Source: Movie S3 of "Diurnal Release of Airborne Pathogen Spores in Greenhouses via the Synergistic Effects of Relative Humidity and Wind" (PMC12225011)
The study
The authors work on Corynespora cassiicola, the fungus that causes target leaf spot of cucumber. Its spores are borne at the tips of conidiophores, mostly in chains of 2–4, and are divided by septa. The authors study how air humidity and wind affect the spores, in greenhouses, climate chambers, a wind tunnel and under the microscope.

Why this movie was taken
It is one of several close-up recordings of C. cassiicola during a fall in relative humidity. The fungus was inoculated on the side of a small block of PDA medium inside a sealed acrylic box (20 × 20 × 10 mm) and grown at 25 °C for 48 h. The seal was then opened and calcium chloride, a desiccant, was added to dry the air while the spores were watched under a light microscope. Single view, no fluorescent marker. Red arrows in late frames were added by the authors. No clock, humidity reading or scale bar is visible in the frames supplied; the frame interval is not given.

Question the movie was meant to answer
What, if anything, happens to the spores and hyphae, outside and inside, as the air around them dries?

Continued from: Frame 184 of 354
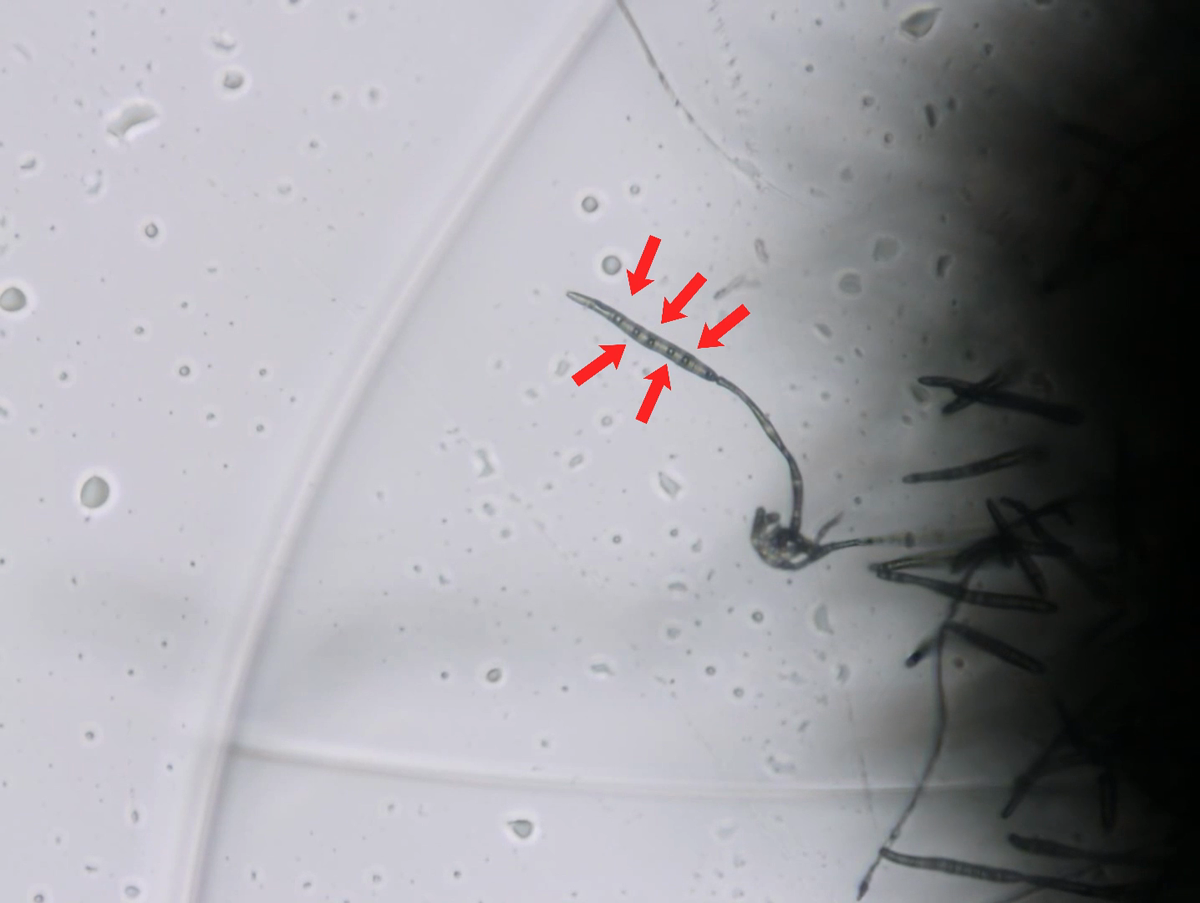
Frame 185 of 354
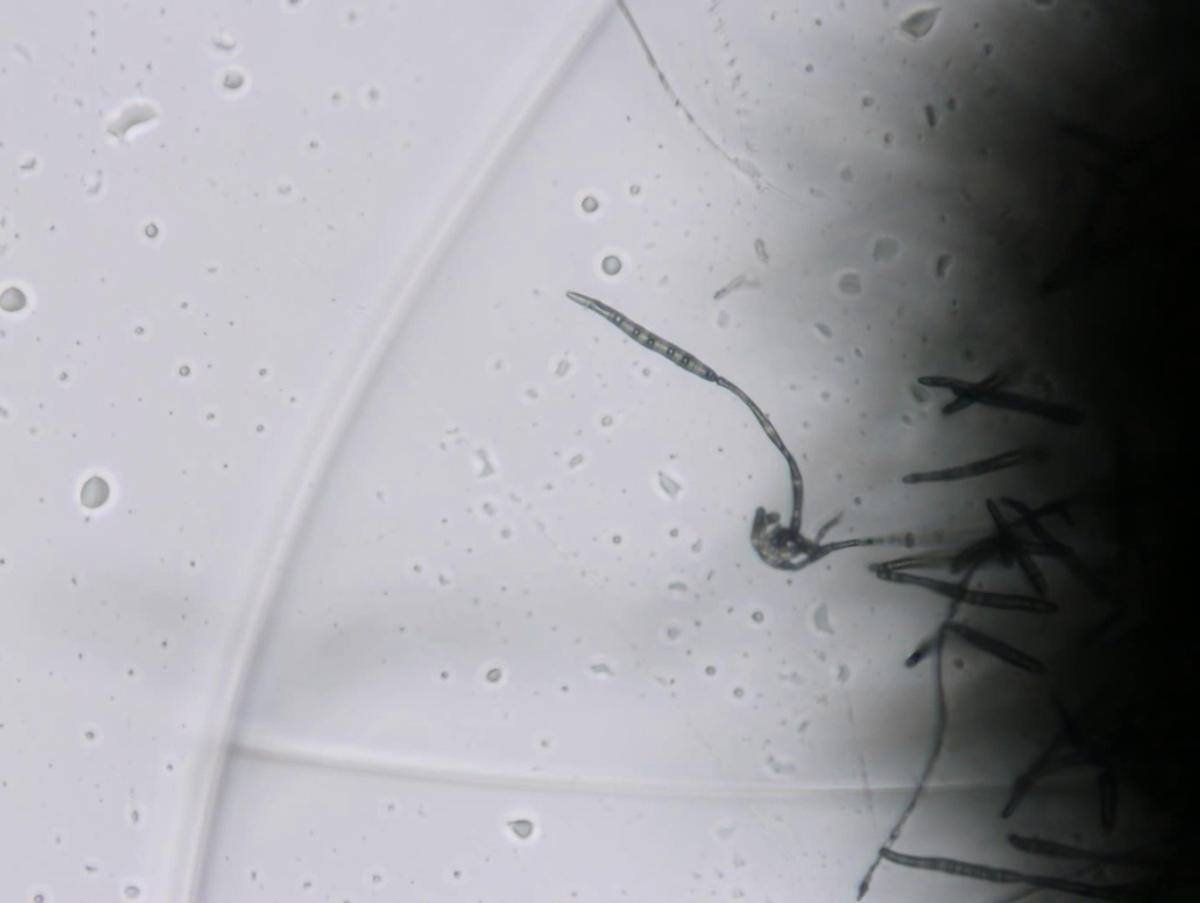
The spore and stalk do not visibly change in this single-frame step: the conidium keeps its angle, slim outline and attachment, and its internal pattern is the same. The authors' arrows have gone; they covered the interval in which the six bubbles appeared, so the spore's interior is probably what they wanted seen.

The pattern persists as dark-rimmed bright spots alternating with pale stretches, while the flanks of the body remain fairly smooth. A lasting pattern argues against passing glare. Corynespora conidia are described as thick-walled and pseudoseptate [PMC10338080], so the partitions themselves could produce contrast. However, the spots lie between the cross-walls that were visible before they formed, one to a compartment, rather than on them. That favours gas inside the cells over contents shrinking away from the partitions. Stiff walls probably hold the body open around the bubbles, whereas the dented tip seems to have given way inward.

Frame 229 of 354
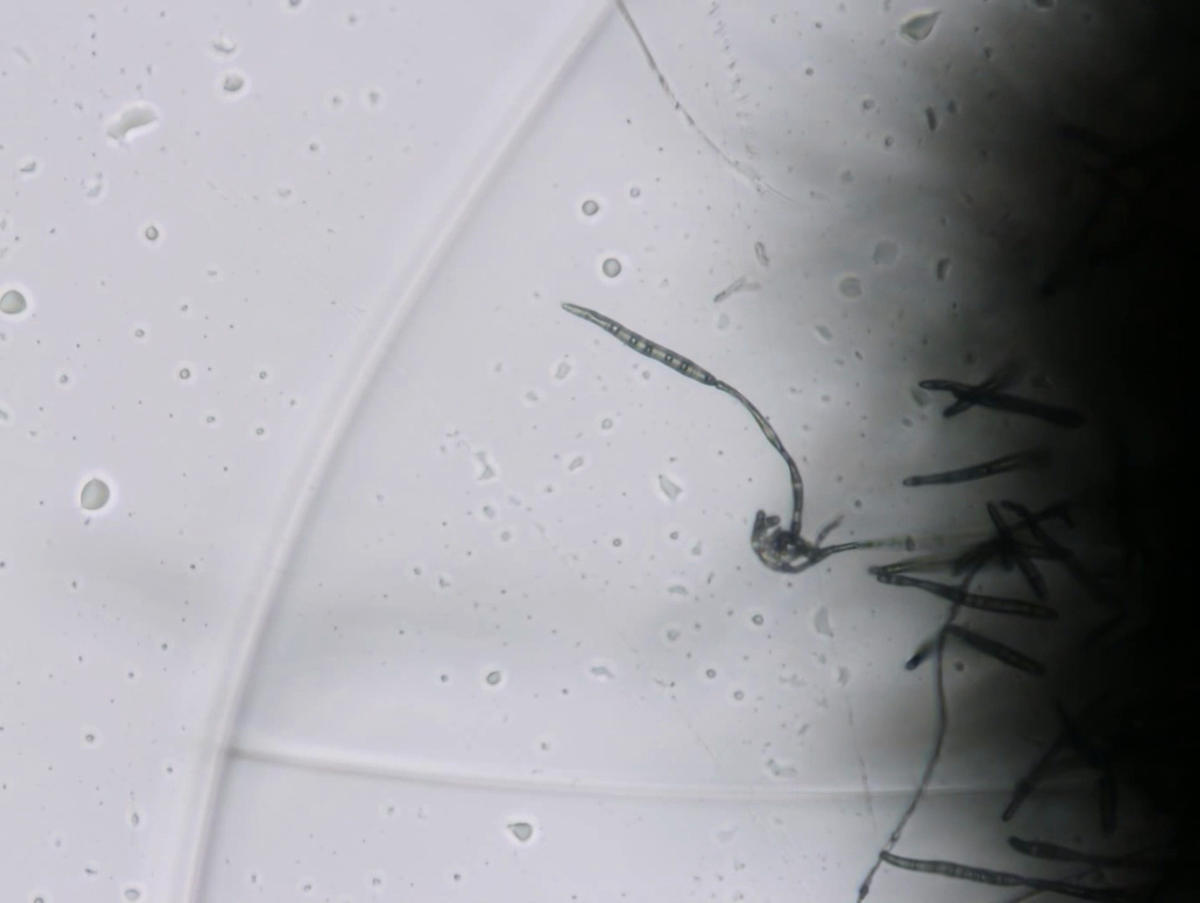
The stalk keeps bending as it dries, and it turns the spore as a nearly rigid body. Through the whole interval the conidium turns slowly and steadily by about another three degrees, in the same direction and at the same pace as before, while the basal knot hardly moves and the spore keeps its length and attachment. The stalk stays angular and narrow, with pale stretches between darker constrictions, so uneven flattening or twisting of its drying wall probably drives the turn.

Inside the spore no new bubble forms. The existing ones widen gradually, the youngest by about a third, and their centres brighten, as expected if gas spaces enlarge while the cells lose more water. The bubble-free tip narrows slightly instead. A conidium nearer the agar now gains its own lasting bright spot at about frames 190-194, so the internal change is probably not peculiar to one spore, although that spore is dim.

No sudden recoil accompanies the bending: the movement resembles gradual shrinkage of the wall rather than a snap.

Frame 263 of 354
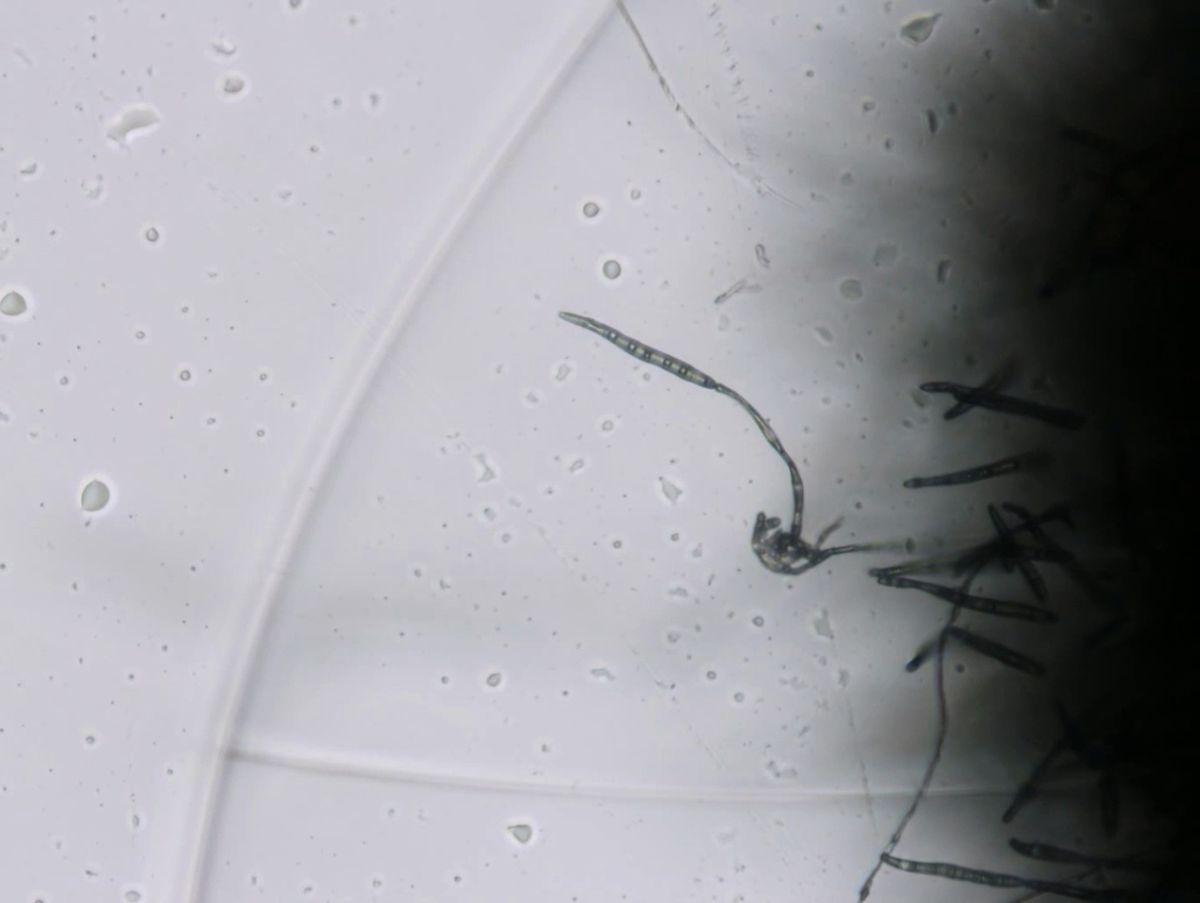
The stalk continues to dry and bend slowly, tilting the spore about another two degrees in the same direction. Once the small drift of the view is allowed for, the spore's base moves much less than its tip, and the upper stalk turns as much as the spore while its lower part hardly turns, so most of this bending comes from the upper stalk. Pale, flattened-looking stretches still alternate with darker constrictions along the stalk, which fits uneven shrinkage or twisting of its wall. The pace is that of the previous interval, with no jump or recoil, and the junction holds.

Inside the spore the six bubbles stay in place and widen a little more, while the tip narrows slightly, so the cells are probably still losing water slowly. A second bright spot appears in the conidium nearer the agar at about frame 236, beside its first, so that spore also seems to change one place at a time.

The remaining droplets hardly shrink now; some may be residue or a less volatile liquid, so their survival is weak evidence of moist air.

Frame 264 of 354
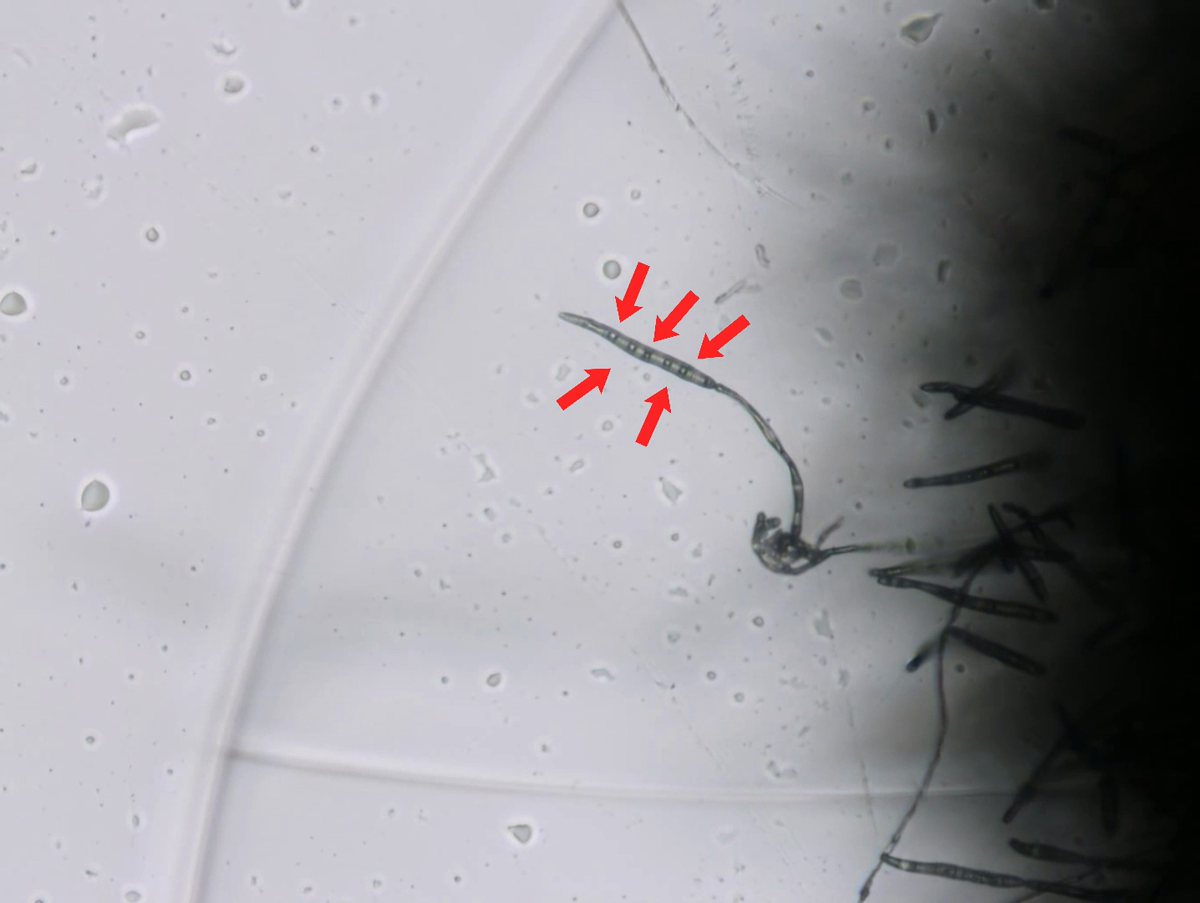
The spore and stalk do not visibly change over this single-frame step. The conidium keeps its tilt, its slim, fairly smooth flanks and its attachment, and the stalk keeps its alternating pale stretches and dark constrictions. The slow bending advances by less than a tenth of a degree, and nothing recoils.

The authors' arrows return to both flanks of the spore's middle and basal compartments, where dark-rimmed bubbles still alternate with pale stretches. They leave out the pale tip and the junction, so the marked event again concerns the spore body rather than its release. They may mark the lasting bubbles, or a change about to begin there.

One compartment still lacks a bubble: the second from the stalk remains evenly pale between its cross-walls, although cells on both sides have had theirs since well before. Its contents may be under less tension, or may simply have no weak point from which gas can start. A steady pattern does not measure the water or tension left.

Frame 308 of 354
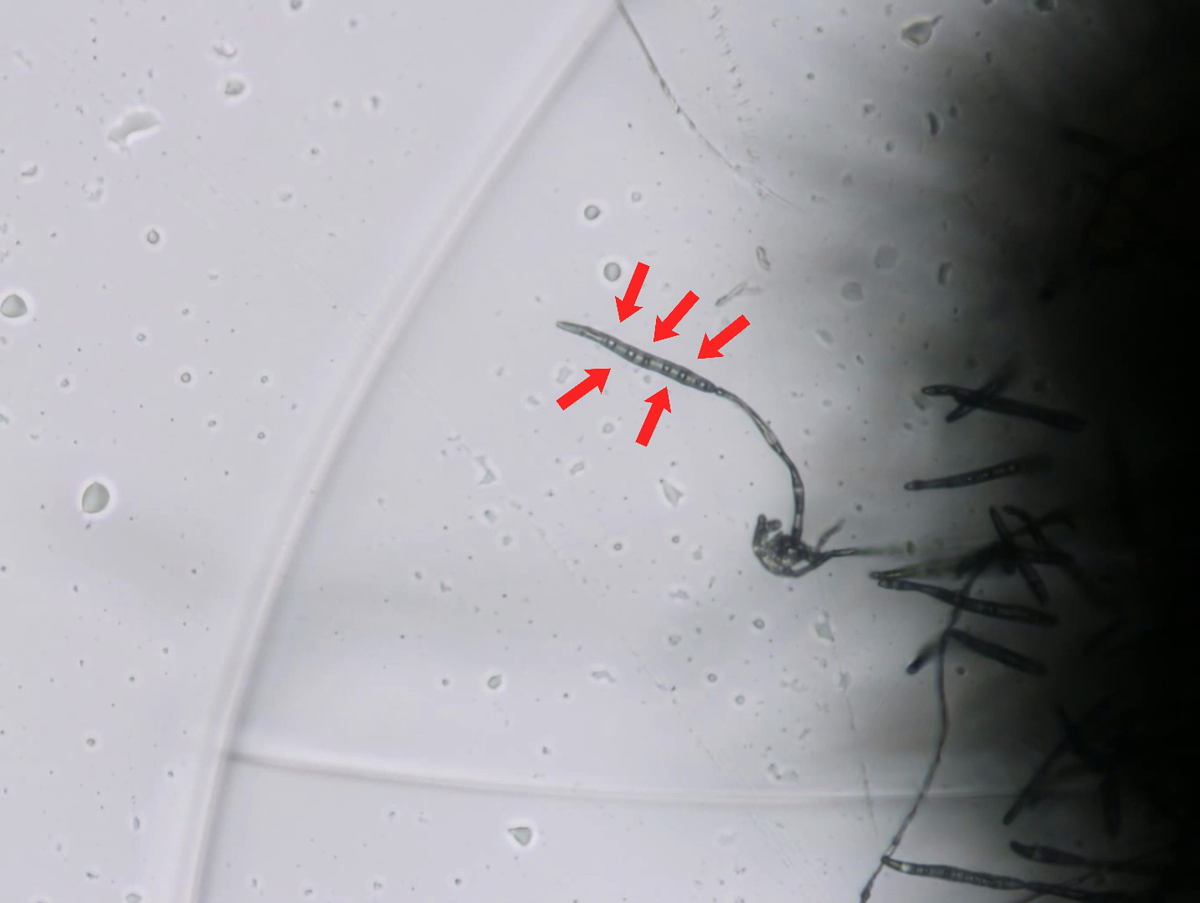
A seventh bubble forms in the spore. At frame 279, between one frame and the next, a dark-rimmed spot appears in the second compartment from the stalk, the one that had stayed clear, and then persists and sharpens. Seven neighbouring compartments from the stalk toward the tip now hold one bubble each. The long delay after the earlier ones suggests that compartments differ in wall permeability, in the tension they reach or in weak points where gas can start; which of these matters is a guess.

The pale stretches of the other compartments hardly change, so this is a local event rather than a rearrangement of the whole interior. The older bubbles widen slightly, and the tip narrows a little more without one. A third bright spot also becomes distinct in the conidium nearer the agar at about frame 276.

The stalk meanwhile tightens its curve slightly, turning the spore about two degrees, somewhat more slowly than before. Its pale stretches and constrictions persist, the junction holds and no recoil accompanies the new bubble, so a single late rupture releases too little strain, or too gently, to move or free the spore visibly.

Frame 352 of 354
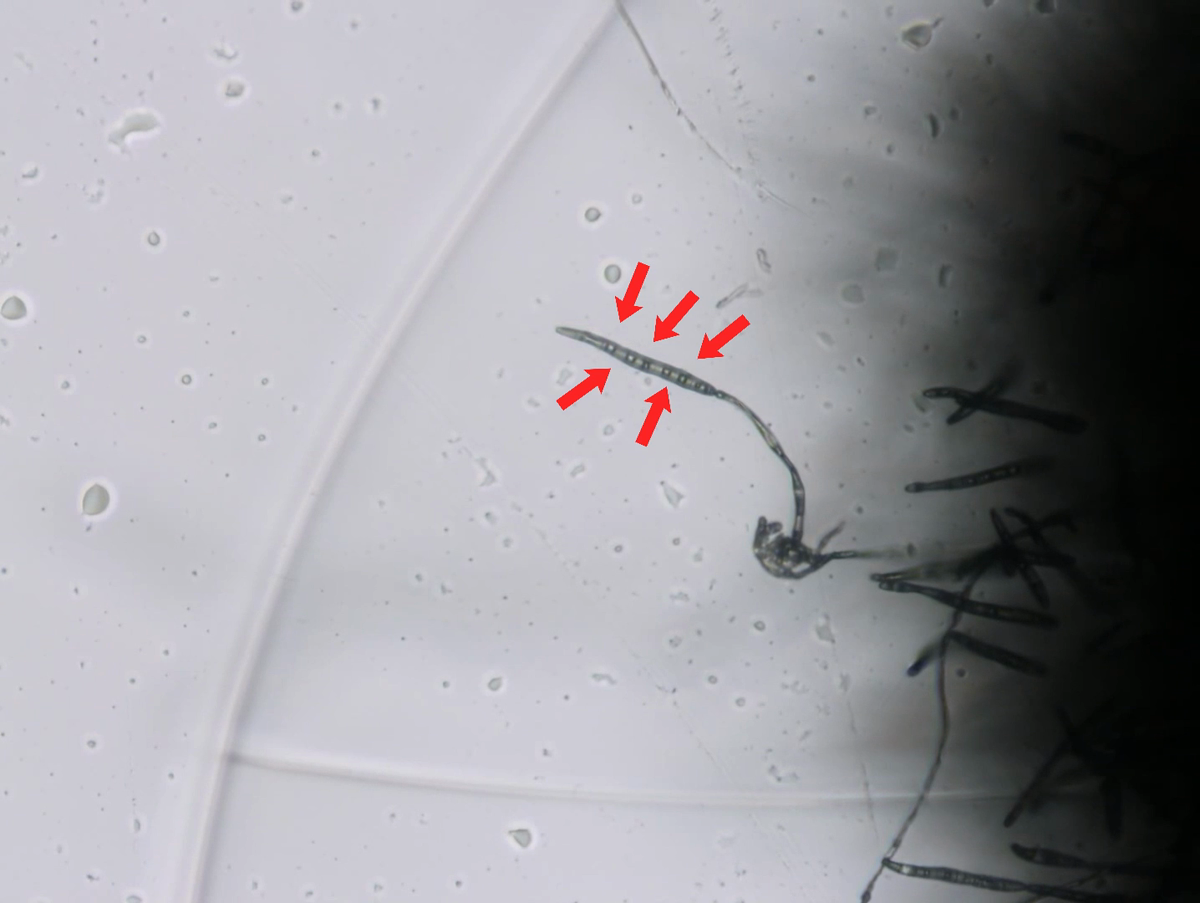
The spore and stalk are approaching a dried, slowly changing state. Once drift is allowed for, the spore turns by only about a degree more, in the same direction as before and at less than half the pace of the previous interval, so the stalk's bending has nearly run down. This is expected if its wall has little water left to lose or has stiffened in its new curve.

Inside the spore all seven bubbles persist, one to a compartment, and most now hold their size; no new one forms, and the pale stretches between them do not change measurably. The tip stays free of bubbles and has become clearly slimmer than when it was wet. The conidium nearer the agar keeps its spots too.

The movie thus shows stalk bending and abrupt, lasting bubbles inside the septate spore, without visible recoil of this spore or release. Rupture of cell water under tension remains the likely but unmeasured cause. The spore still holds at its junction, so in these frames drying alone does not free it; in a greenhouse, wind or further drying might.

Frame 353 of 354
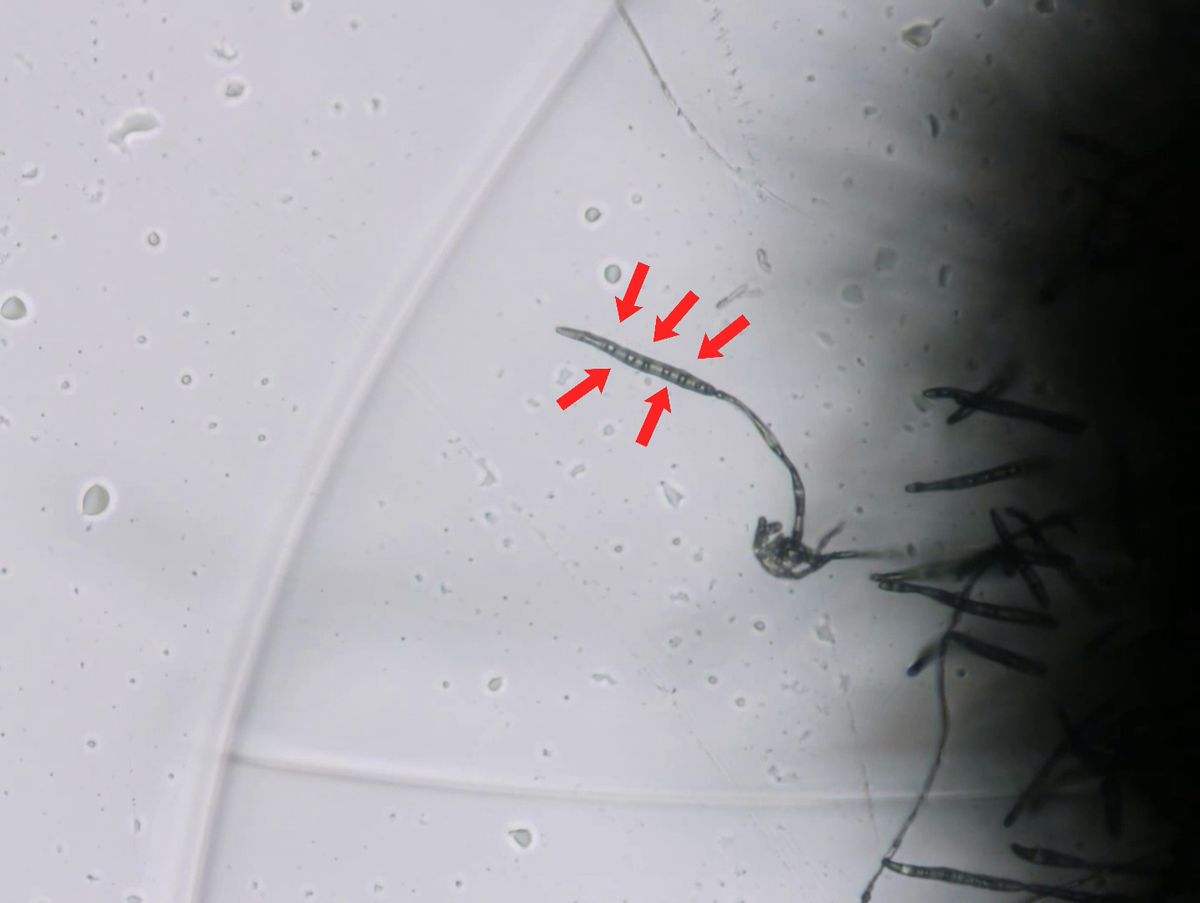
The spore and its stalk do not visibly change over this single-frame step. The conidium keeps its tilt, its row of seven bubbles and its attachment, and the stalk keeps its curve, pale stretches and constrictions.

The stillness fits a stalk whose bending has nearly run down, but one frame is too short to show that slow drying has stopped. It does show that no further compartment suddenly fills with a bubble and no wall recoils here. The internal pattern therefore remains a lasting state of the dried spore: gas spaces, probably formed under tension, held open by walls that have not collapsed around them. Rewetting the spore would show whether the bubbles dissolve and the compartments refill, and whether the cells survive; membrane and lipid dyes would confirm that the spots are gas rather than vacuoles or lipid.

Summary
Hyphae in the agar supply an aerial stalk, probably the conidiophore, that bears one septate conidium. Drying air takes water from these exposed cells, while walls and cross-walls determine how they deform. With no stated interval, only frame numbers give timing. In frames 1–83 condensation shrank but the fungus nearly kept its form. From about frame 92 the stalk bent and narrowed, and from about 114 the spore's wall dented near its tip. Between 128 and 160 six dark-rimmed bubbles appeared, each within one or two frames and each in its own compartment: first near the dented tip (128), then in the cell nearest the stalk (132), then between (135, 137–138, 147, 160). A seventh appeared at 279 in the one neighbouring compartment that had stayed clear. The bubbles lasted and most widened slowly. Bending slowed after about frame 300; the spore turned roughly 17 degrees in all and stayed attached. Falling turgor and uneven wall shrinkage probably drove the bending; rupture of cell water under tension probably made the bubbles.

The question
The movie answers it for this spore. Outside, the stalk thins, becomes angular and bends; the spore's middle slims by only about 7%, while its tip dents and narrows more (compare frames 1, 124, 184 and 353). Inside, bubbles form abruptly, one per compartment (compare 127, 138, 169, 278 and 279), and persist. The authors' caption also calls them air bubbles. The spore slips back only about 0.2 degree, at frames 132–137, with no visible rebound of its wall, and it is not released. Another movie of the set shows a spore parting from its stalk and one shows strong swinging without bubbles being reported, so bubbles and release need not go together. Gas content, tension and the humidity threshold are not measured here, and there is no undried control.

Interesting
1. The tip dents and narrows without a bubble, while the stouter body keeps its shape and cavitates. A compliant wall may relieve tension by folding inward; a stiff wall may hold until the water breaks. The contrast is clear; the cause is a guess. Measure wall thickness and stiffness by compartment, and compare pigment-deficient mutants.

2. The last compartment held out long after its neighbours. Bubble formation may depend on chance weak points or on differences in wall permeability. The timing is certain, the reason is not. Score onset times in many spores at several drying rates, then rewet them to see whether late or bubble-free compartments germinate better.

3. Neighbours respond too. A conidium nearer the agar gains lasting bright spots at about frames 190, 236 and 276, and another at the agar edge swings sharply at frames 119–121. The jump is clear; the dim spots are of moderate confidence. High-speed imaging of many spores would show whether jumps come from cavitation, stalk strain or a breaking water film, and whether they help wind detach the spore.

